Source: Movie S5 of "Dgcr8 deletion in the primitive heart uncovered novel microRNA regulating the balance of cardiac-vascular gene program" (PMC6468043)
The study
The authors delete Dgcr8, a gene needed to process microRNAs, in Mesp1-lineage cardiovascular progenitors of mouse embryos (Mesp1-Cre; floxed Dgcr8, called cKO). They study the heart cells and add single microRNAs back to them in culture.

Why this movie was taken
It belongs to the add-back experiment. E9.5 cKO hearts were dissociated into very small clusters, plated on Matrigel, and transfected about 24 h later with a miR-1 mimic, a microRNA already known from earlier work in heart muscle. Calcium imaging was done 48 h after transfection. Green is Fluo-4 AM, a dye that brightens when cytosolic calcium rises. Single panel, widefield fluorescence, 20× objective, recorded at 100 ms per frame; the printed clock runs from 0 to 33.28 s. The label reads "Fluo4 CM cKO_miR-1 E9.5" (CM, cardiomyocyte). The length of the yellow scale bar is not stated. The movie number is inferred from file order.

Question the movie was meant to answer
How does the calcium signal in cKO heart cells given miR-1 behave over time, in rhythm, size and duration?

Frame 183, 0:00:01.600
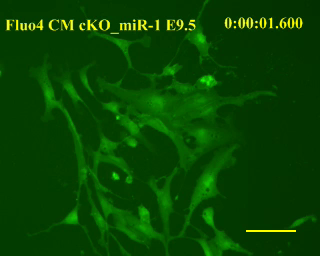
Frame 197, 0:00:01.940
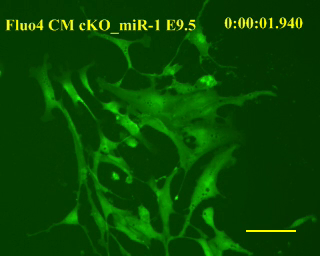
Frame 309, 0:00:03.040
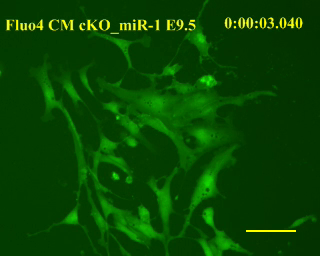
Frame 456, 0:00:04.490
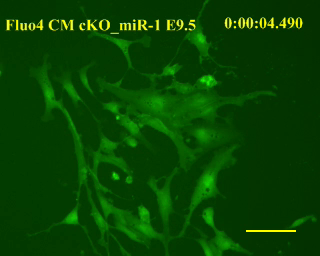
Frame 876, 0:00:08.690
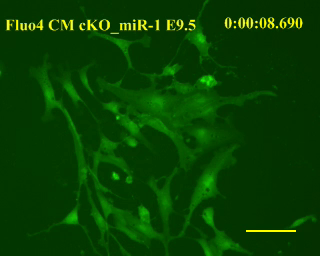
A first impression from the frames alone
The delay to the follower cells lengthens and then a beat is dropped, but rest time does not explain the order. Seen: the followers jump about 0.2 s after the large group in beats 1 and 2 and about 0.4 s after it in beat 3, and stay at rest in beat 4 although the large group reaches its usual peak. The large group's preceding intervals are about 8.8 s (beat 2), 5.8 s (beat 3) and 6.7 s (beat 4), so the failure came after a slightly longer rest than the beat that conducted. Established: in cardiac tissue, lengthening delay followed by block is the pattern of a marginal connection or poor excitability downstream. Inference: simple incomplete recovery would predict failure at beat 3, so a progressive loss (weaker coupling, fading follower excitability, light exposure) or chance failure near threshold fits better. Four beats sampled at 100 ms are too few to separate these.

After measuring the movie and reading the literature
Heart cells follow later, then miss a beat
In one small network of mutant mouse heart cells given miR-1, a chain of edge cells (5 of 43 measured spots) answered three beats of the main group, clearly later on the third, and then missed the fourth, for a reason the movie cannot show.

The test that would settle the cause cannot be run: there is no voltage, connexin, temperature or light-dose record, and no control-mimic movie.

What is seen is solid but small. Four times in 33 s a loose net of heart cells lights up together. A chain at its upper left lights up just after the rest, and on the fourth beat does not light up. That is 5 of 43 active spots and one event; the other 38 keep at least three quarters of their jump in every beat. The slender edge cell rises by 73, 70 and 93%, then by 4%, within noise, while the leaders reach full size. Drift and saturation cannot do this. The delay is about 0.1 s, 0.1-0.2 s, then 0.35 s; only the third is clearly longer at this camera speed. Leader intervals of 8.7, 5.7 and 6.6 s confirm that rest time since the last beat does not rank the outcomes.

The explanation is partly supported. The chain fails as a unit, which suggests one weak entrance. Peak size does not shrink beforehand, but the followers' upstroke does slow over beats 1-3, by about a fifth against almost none elsewhere, so falling excitability in the followers is as open as weaker coupling. A progressive change is my lead (50%). Against it, three delays rise in order by chance 1 time in 6, and a single lost beat may be luck at threshold (27%). Loose entrainment is not fully excluded: the timing match has P about 0.02.

The pattern does not repeat exactly. No spot drops a beat in the untreated cKO cluster (0 of 9), the wild-type cluster (0 of 11) or the main miR-541 net (0 of 47). One two-cell island in the miR-541 movie matches 12 of 12 main beats, then comes loose and beats alone, but its lags do not rise in order and no clear bridge to the net is visible. Some rhythms slow during recording, most clearly one wild-type cell (3.2 to 5.1 s), but the miR-1 net does not slow steadily. Light or cooling as the cause is a guess, and nothing ties the lost beat to miR-1.

The source paper does not report it in the passages read, in Figs 1I-K and 5, or in its four supplements. Fig. 5B shows about ten regular beats in 30 s for miR-1; this field shows four irregular ones. The nearest opened result is lengthening delay then block in the rabbit AV node; irregular distal responses were imaged in paced atrial cultures. What is new is one unpaced, very slow example in these cells, useful mainly as a warning that a single trace hides cells that do not follow.

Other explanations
1. Chance failure at a near-threshold connection, no progression: about 27%. For: one drop in four; chance order 1 in 6. Against: beat-3 delay plus slowing upstroke point the same way before the drop.
2. Recovery-limited, including memory of the short previous cycle: about 10%. For: longest delay follows the shortest interval. Against: failure follows 6.61 s while 5.71 s conducted; followers' own rest was about 6.2 s, still longer.
3. Followers are independent or loosely entrained oscillators: about 10%. For: the miR-541 island and the WT corner cell do beat alone; P for the coincidence is only about 0.02 under a rigid shift. Against: 3 of 3 follower events come just after a leader event and none elsewhere in 33 s.
4. Failing calcium release in the followers with conduction intact: about 2%. For: upstroke per sample falls. Against: peak dF/F does not (0.73, 0.70, 0.93).
5. Focus, bleaching, splicing or scaling: about 1%. Against: drift and saturation checks and normal adjacent leaders in the same frames.

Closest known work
NEAREST: PMC10154624, passages opened and read: optical mapping of rabbit AV node, step delay rises over beats 1-3 (26 to 89 ms in the episode) and beat 4 fails. Same: lengthening delay then block at a boundary. Differs: intact heart, rapid pacing, voltage dye.
PMC3596315, passages opened and read: Fluo-4 in paced HL-1 atrial cultures, per-cell delays and irregular distal responses; worse with LDL, with less Cx40 and SERCA2. Same: calcium imaging of missed distal beats. Differs: failure at short pacing intervals.
PMC4881563, passages read: miR-19b mimic causes irregular beating rescued by GJA1; miR-1 also represses GJA1. Differs: no per-cell propagation in the passages read.
PMC13271624, passages read: more Cx43 improves calcium synchrony in hiPSC cardiomyocytes; no delay-then-block in the passages read.
PMC9866089, passages read: E10.5 mouse cardiomyocyte beating and dye coupling; no dropped beats in the passages read.
PMC6438583, not opened: conduction among non-conducting cells.
LEFT AS NEW: one unpaced example at 6-9 s cycles in embryonic Dgcr8-null cells given miR-1.

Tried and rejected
Scattered leader light: rejected, beat 4 is an internal control and cell-free pixels beside the miR-541 island show no jump. Subthreshold response in beat 4: not above quiet windows. Slow foot before the beat-3 jump: barely above quiet scatter, not used. First-pass 'drops' in untreated cKO lay in background (sd 0.8); restricted to the cluster, 0 of 9. The detector does find real non-followers: the WT corner cell. Reading the miR-541 island as the same progressive block: withdrawn, lags do not rise in order. 'Followers show no weakening': narrowed to peak size, as upstroke falls. Literature searches on phototoxic block and low-density propagation gave nothing closer in titles and openings; paywalled work was not reachable.

